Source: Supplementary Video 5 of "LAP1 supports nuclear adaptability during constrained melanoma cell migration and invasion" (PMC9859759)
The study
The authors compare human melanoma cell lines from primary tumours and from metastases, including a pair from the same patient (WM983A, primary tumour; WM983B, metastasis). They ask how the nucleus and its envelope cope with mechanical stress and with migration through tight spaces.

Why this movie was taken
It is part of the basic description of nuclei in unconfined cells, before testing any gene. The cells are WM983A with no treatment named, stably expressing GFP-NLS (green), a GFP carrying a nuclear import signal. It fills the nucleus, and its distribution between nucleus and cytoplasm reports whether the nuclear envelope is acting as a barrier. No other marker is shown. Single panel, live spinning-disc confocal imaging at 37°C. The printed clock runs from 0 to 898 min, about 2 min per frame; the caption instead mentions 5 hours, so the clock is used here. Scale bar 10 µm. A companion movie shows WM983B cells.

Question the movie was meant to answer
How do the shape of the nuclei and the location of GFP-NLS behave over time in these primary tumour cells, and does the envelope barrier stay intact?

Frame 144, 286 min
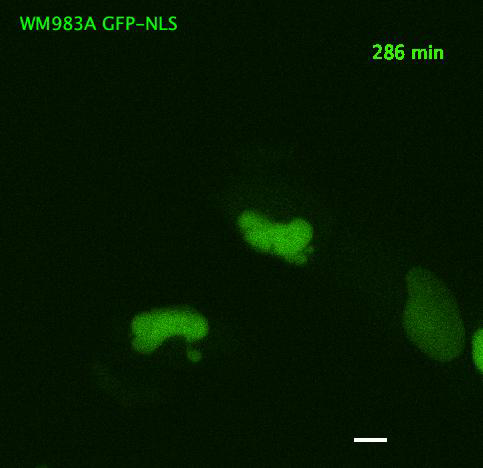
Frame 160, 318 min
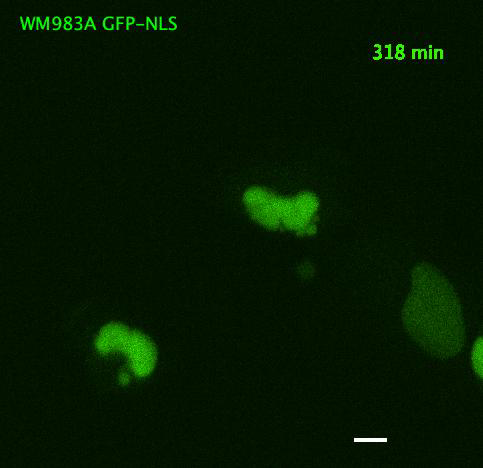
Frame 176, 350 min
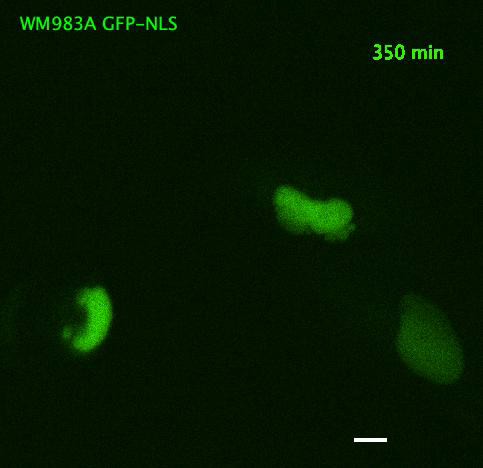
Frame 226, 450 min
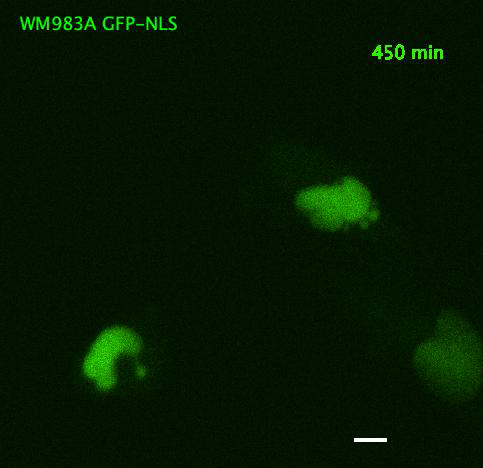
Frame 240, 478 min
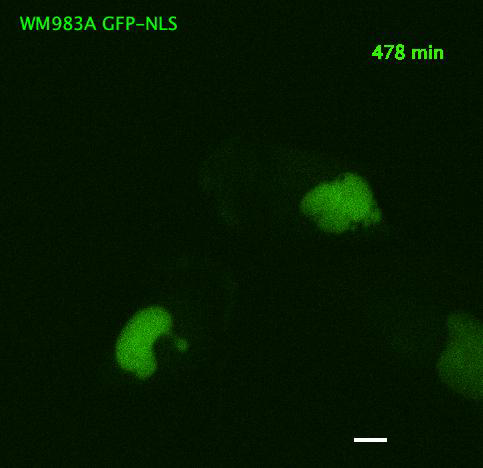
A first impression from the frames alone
One unconfined primary-tumour nucleus ruptures and reseals repeatedly, in clusters. Seen: the notes record nearly half the nuclear GFP-NLS lost within 2 min at 242-244 min. At 256 min the reporter fills a spindle-shaped cell around a dim nucleus, and by 282-286 min the nucleus is bright again. Three more spills follow at 356, 362 and 372 min and a weaker one near 468 min. Smaller events at 62 and 872 min flank the series. The kidney-shaped nucleus in the same plane stays bright. Known: import refills the nucleus only once leakage is sealed or small. Inference: the events bunch instead of spreading evenly, which suggests a lasting weak site or a temporary fragile state after an imperfect repair. No confinement was imposed, so the cell's own tension may be enough.

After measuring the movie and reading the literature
A cancer nucleus leaks and refills repeatedly
One of three tracked nuclei in unsqueezed primary melanoma cells leaked a nuclear fluorescent protein into its cell body seven times in 15 hours and took it back, which the source paper already shows for this same cell; the bunching of the leaks is no more than chance could give.

The observation holds; the clustering claim is not shown. Among three nuclei tracked in this unconfined WM983A field, one, the lobed upper nucleus, abruptly lost nuclear reporter and refilled seven times in 898 min. At 244 min it lost 46% of its intensity in one frame, and 56% by 246 min, while the cell body filled. Smaller spills follow at 356, 362, 372, 468 and 872 min. The 62 min event, measured after splitting the touching pair, belongs to the same nucleus (N -9%, C/N 15 times noise). The same detector found no event in the kidney-shaped neighbour, or in the third nucleus over the 378 min tested. Cell-region signal dips 12% for one frame and then sits about 5% lower, far less than the nuclear loss, so focus or bleaching is a poor explanation, though there is no z-stack.

The interval test went against clusters: random timing gives this variability about one time in five, and more often if close events are merged (P=0.20-0.68). Seven events in one cell cannot settle it either way. Video 6 intervals look bunched (P=0.006), but its nucleus stays dim and later ruptures may be missed.

Better supported is that 356, 362 and 372 min are not separate, completed repairs: the nucleus regained only 97-98 of an earlier 115-121 before leaking again. An imperfectly sealed lesion would do this. The site is not visible, so whether the same place reopens is untested, as is the cause. The paper shows that ROCK inhibition reduces ruptured blebs, which makes the cell's own tension reasonable. In this movie 2 of 7 ruptures precede a recoil by one frame, but 5 do not, two larger recoils had no rupture, and Video 6 gives 0 of 9.

The source paper removes most of the novelty. Extended Data Fig. 4d is this very cell, labelled repetitive, transient rupture, with three events boxed. Fig. 2i,j plot duration and rate; 0.47 per hour here matches the WM983A median of about 0.45. The one WM983B nucleus in Video 6 also ruptures repeatedly (8 detected drops). Repeated rupture in lamin-deficient nuclei, with slower recovery in repeat rupturers, is known, as is repeated rupture of one bleb.

What is left is small: extra events in a published cell and a hint of incomplete resealing. Waiting times across many cells, with a rupture-site marker, would be the decisive test.

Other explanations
1. Focus loss, z-motion or bleaching: under 3%. Cytoplasm gains as nucleus loses, and other nuclei in the plane show no event. Against me: cell-region total dips 12% for one frame at 244 min, and without a z-stack small volume changes remain possible.
2. Mitotic envelope breakdown: under 1%. Lobed outline persists and refilling takes minutes, without division.
3. Independent ruptures at a constant rate: about 45%. Not rejected, but seven events give little power.
4. Lasting weak site or imperfect repair for 356-372: about 55%; partial recovery fits, site not seen.
5. Rupture tied to recoil of the cell: 2 of 7 onsets (244, 372) are followed within one frame by nuclear jumps of 22 and 29 px; circular-shift P=0.017, found after looking and uncorrected; that test used seven onsets from 244 on, including the doubtful 258. Against: the other 5 counted ruptures had none in the next frame, jumps of 41 and 33 px at 480 and 612 min had no rupture, and Video 6 gives 0 of 9. Video 6 same-frame shifts (4 of 9, P=0.002) are confounded by segmentation of a dimming nucleus.

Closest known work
Nearest: PMC9859759 (source; passages and figures opened): same cell, repeated rupture shown and counted. Left over: four further events in this cell, the partial recovery between 356 and 372 min, and an interval test that found nothing.
PMC4962089 (opened): unconfined lamin A/C-knockout fibroblasts, about 200 cells over 15 h: about two ruptures per nucleus, up to 15, 45% none; repeat rupturers recover more slowly, and additional weak ruptures are proposed. Same: repeated rupture in prone nuclei, incomplete resealing suggested. Differs: knockout, not melanoma.
PMC13761373 (2026, passages opened): several ruptures in the same bleb (2.2 per bleb in wild-type MEFs, 4.6 with VPA). Same: lasting weak site. Differs: site seen directly, MEFs.
PMC5527285 (passages opened): actomyosin-driven rupture in HeLa lacking myosin phosphatase, mean 15 min. Differs: gene depletion.
PMC8657813, PMC12669966 (abstract openings only): rupture at weakened lamina; lamin B1 loss in ruptured blebs.

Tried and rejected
- Clustering tests on four event definitions over the movie: none significant for CV. A window chosen by the first reader tested against the whole movie gives P about 0.04-0.05, which is circular.
- Video 6 interval CV 1.72, P=0.006: favours bunching, but the nucleus stays dim after 312 min, so later ruptures could be missed; one onset (842 min) was added by eye. Not relied on.
- First tracker merged the touching pair before about 180 min; redone with splitting.
- Stage jump as the source of large displacements: cells move differently and some not at all.
- Reading the leak site from the first lobe to dim: nucleus-wide within one frame.
- A further ring peak near 680 min: slow, no step, not counted.

